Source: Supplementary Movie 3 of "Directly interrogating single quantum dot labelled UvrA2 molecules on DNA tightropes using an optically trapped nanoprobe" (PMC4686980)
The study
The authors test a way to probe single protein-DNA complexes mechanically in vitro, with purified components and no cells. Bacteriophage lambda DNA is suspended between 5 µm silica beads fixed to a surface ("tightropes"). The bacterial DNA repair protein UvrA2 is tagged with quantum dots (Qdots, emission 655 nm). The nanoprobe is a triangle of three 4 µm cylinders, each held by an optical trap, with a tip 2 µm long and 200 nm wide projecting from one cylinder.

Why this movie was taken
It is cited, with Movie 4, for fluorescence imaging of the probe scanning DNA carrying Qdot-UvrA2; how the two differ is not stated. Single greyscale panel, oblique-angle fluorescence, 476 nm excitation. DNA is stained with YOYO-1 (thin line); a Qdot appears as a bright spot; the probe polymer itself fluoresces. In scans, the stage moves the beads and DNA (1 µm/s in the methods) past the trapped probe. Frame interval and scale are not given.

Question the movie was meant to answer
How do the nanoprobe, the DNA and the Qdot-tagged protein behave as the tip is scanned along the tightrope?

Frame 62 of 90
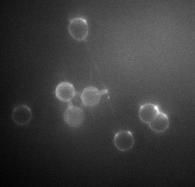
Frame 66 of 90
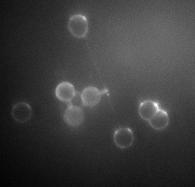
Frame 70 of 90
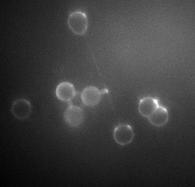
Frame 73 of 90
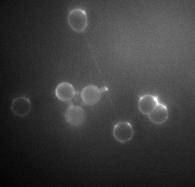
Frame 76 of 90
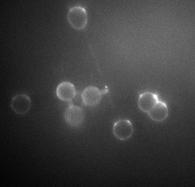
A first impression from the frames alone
Second encounter turns a resting probe and then lets it recoil. Seen: the probe stays still to about 0.1 µm while roughly 2 µm of DNA passes (62-70). It is carried along only after the spot has merged with the tip, then recoils about 0.6 µm within two frames as the spot reappears on the upper-bead side. Inference: the complex is a mechanical obstacle, and the event is better isolated than the first encounter. Adhesion of Qdot or DNA to the polymer is not excluded.

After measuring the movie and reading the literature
Probe catches and slips past DNA-bound protein again
When a laser-held probe slides back along a DNA strand, it is carried along once it reaches a glowing DNA-bound protein complex and snaps back as it slips past; the authors already report this behaviour, though smaller catches also occur away from the glow.

First, what counts against the reading. In Movie 4 a smaller load and one-frame recoil (about 2 degrees) happens with the visible spot 8-9 pixels beyond the tip. That partly meets the first reader's own refutation test. On the forward pass of Movie 3 loading also starts before the spot reaches the tip. No Qdot-only movie, or bare DNA scanned obliquely, is available.

The return event itself is real. A protein bound to a DNA tightrope should act like a knot on a string: a sliding tip stops at it, is carried along, then jumps past. Between frames 62 and 70 the stage carries about 1.55 µm of DNA past the tip (not 2 µm) while the tip barely moves along the scan. The spot merges with the tip at frame 68. From frame 70 the tip is carried at 0.70 of stage motion, matching 0.69 on the forward pass. At frame 74 the probe has turned 3-4 degrees and the tip is 0.61 µm off rest. One frame later it springs back 0.53 µm, the largest single-frame tip step in the movie. All cylinders take part, and the stage stops only afterwards. The spot reappears above the tip, within about 0.05 µm of its original place on the DNA.

The probe was not fully at rest beforehand: it was still shifted sideways by 0.2 to 0.1 µm, I infer by the oblique DNA. The event is cleaner than the first encounter but not isolated, and the stage stop leaves no later baseline.

Over both Qdot movies, 3 of 4 spot passages show load and quick recoil; one of the four returns fully to rest; the Movie 4 return shows only gradual change. Movie 2, bare DNA pushed sideways, deflects smoothly.

So a local obstacle at the spot is the likeliest cause of this event (about 75%). Whether protein, Qdot or sticky polymer sets the resistance is untested, and a dark second complex could explain the spot-free recoil.

The paper already reports the behaviour. Its supplement titles both movies as deflection by a single UvrA-Qdot. The text describes repeated deflection at the same places, rapid return, and a protein still present on the return trip. Figure 3 and Supplementary Figures 3 and 4 plot return-sweep peaks. A DNA-loop scanner earlier saw forward and backward spikes at bound EcoRI. Real, ordinary for this assay, not new.

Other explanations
(a) Adhesion of Qdot or DNA to the SU8 tip: not excluded, about 20%. For: no Qdot-only control; the spot-free recoil in Movie 4. Against: 1.5 µm of free sliding beforehand and an unchanged spot position.
(b) An unlabelled or dark second complex near the spot: cannot be told; it could explain the Movie 4 spot-free recoil. The paper's Fig. 3 and Supp. Fig. 3 show two interaction sites on one strand.
(c) Bending of oblique DNA alone: about 5% for the recoil, but real for the background: 6.5-7.8 deg with the spot clear of the tip at frames 37-43 of Movie 3, relaxing smoothly on reversal.
(d) Stage stop: <3%; recoil precedes it.
(e) Qdot-tip merging fooling the tracker: <3%; all cylinders recoil.
(f) Splice or repeat: no sign.
(g) Out-of-plane tilt: matters at frames 25-50 of Movie 3 (correlation falls to 0.55), small at 70-76 (at least 0.945). Movie 4 fits are poorer near its events (0.77-0.85).

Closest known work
PMC4686980 (source, opened): same phenomenon and movie; return-sweep peaks plotted and annotated from the active pixel sensor. What is left is only the fluorescence tracking of this one return event and the spot-free deflections.
PMC3670887 (opened in passages): a DNA loop scanned at 1 µm/s along lambda DNA is halted by bound EcoRI until the two slip across each other, with spikes at the same sites in forward and backward scans (33 nm offset). Same obstacle-and-slip logic; different probe and protein, no Qdot.

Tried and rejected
Template tracking of the tip in Movie 4 failed (correlation down to 0.32); a rigid whole-probe fit was used instead, on 3-frame averages and then unsmoothed, and it recovers both Movie 3 events. My earlier statement that no comparable sharp recoil occurs without the spot is withdrawn after a check. Converting pixels to force with the paper's typical stiffness gave about 9 pN mean vertex force at frame 74 and 23 pN at frame 33; not claimed, because this movie has no calibration, the probe tilts and the authors' tip correction would lower them. Stage-stop, splice and merging artefacts rejected. Five literature searches found no closer independent report than the DNA-loop paper.

